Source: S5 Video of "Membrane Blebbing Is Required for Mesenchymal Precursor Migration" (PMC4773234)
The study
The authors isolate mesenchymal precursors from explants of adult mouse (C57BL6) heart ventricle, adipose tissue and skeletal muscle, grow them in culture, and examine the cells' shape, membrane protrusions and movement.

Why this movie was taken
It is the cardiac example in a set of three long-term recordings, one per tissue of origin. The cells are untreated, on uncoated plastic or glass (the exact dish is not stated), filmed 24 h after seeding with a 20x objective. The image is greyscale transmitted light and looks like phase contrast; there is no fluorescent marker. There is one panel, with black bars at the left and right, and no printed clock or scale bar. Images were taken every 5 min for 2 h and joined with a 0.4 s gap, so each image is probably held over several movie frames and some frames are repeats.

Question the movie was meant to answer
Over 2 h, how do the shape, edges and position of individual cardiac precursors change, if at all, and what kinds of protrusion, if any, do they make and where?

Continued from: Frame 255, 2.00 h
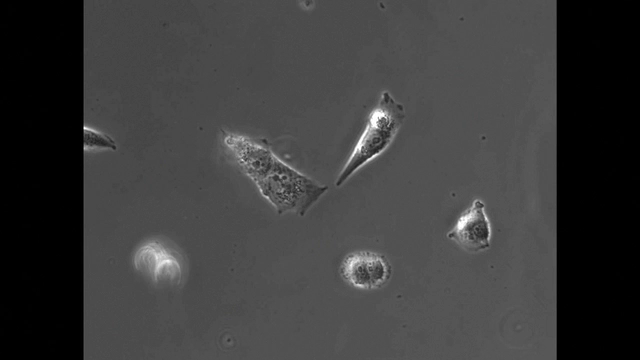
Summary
These cardiac precursors grip the dish at a few corners and repeatedly extend and withdraw small protrusions there, while their bodies shift little. Actin-driven extension, adhesion and myosin contraction probably drive this, but no marker shows them.

Comparing distant frames against debris adds to the stepwise notes: the spindle cell lengthens by about a tenth (0.00–2.00 h) as its forked end gains ground and its narrow tip holds, and its nucleus shifts nearly as far the same way, too slowly to see in one step. The broad cell or pair probes toward the spindle cell, withdraws its lower lobe at about 1.34 h, smooths that side by 1.57 h and ends more elongated, with a smooth sheet facing the spindle cell from 1.92 h. The teardrop cell first shows a side corner by 0.69 h, keeps one from 0.79 h, and ends larger and nearly triangular. The rounder cell stays compact, with brief lumps and a beaded rim. Rounded bodies mostly drift, but one settles on the spindle cell just after 1.02 h and a fainter one on the broad cell's far end by 1.65 h; both stay. No attached cell clearly divides or detaches.

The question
The movie answers the question partly. Shape and edges change in most spread cells, but none leaves its place in 2 h; the spindle cell's nuclear shift is the clearest net movement. Protrusions are mainly short points, horns, dark rounded knobs and small sheets at corners. The spindle cell makes them chiefly at its forked end, the broad cell or pair along several margins, and the teardrop cell at its apex, base and side (0.62, 1.10, 1.57 h). The rounder cell has a beaded rim with bleb-like lumps (0.87–1.02 h). In the study's recording of cardiac precursors at 6 h, sampled every 5 s, similar dark knobs at cell corners are blebs that change within tens of seconds. That supports a bleb reading for many knobs here, and means knobs seen 5 min apart need not be the same one. Sampling every 5 min without labels cannot reliably separate blebs from ruffles, or filopodia from retraction fibres. Few cells are in view.

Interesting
1. The spindle cell lengthens from its forked end while its narrow tip stays anchored, and its nucleus follows by nearly a tenth of the starting cell length. This could be the stretch phase of slow crawling, with rear release still to come. I am fairly sure of the extension and nuclear shift, unsure of the crawling. Longer imaging with labelled actin and paxillin, with and without myosin II inhibition, would test it.

2. Two drifting bodies each settle at one end of a spread cell, stay, and end slightly nearer the host's centre. They could be adherent and carried rearward by surface flow, rolling, or dying cells or fragments; neither host withdraws on contact. Persistence is clear; the second arrival is inferred from its approach path, and the inward shift and its cause are uncertain. Viability dye, confocal stacks and coated beads placed on the cell ends would help.

3. The rounder cell and the broad cell or pair probably each contain two nuclei. They could be binucleate or recently divided sisters, and in the broad one a line between the nuclei in the first 0.4 h also fits two overlapping cells. I am fairly confident of the nuclei, not of which explanation holds. Membrane and nuclear labels, with filming from seeding, would show whether division had failed, cells had fused, or sisters remained together.

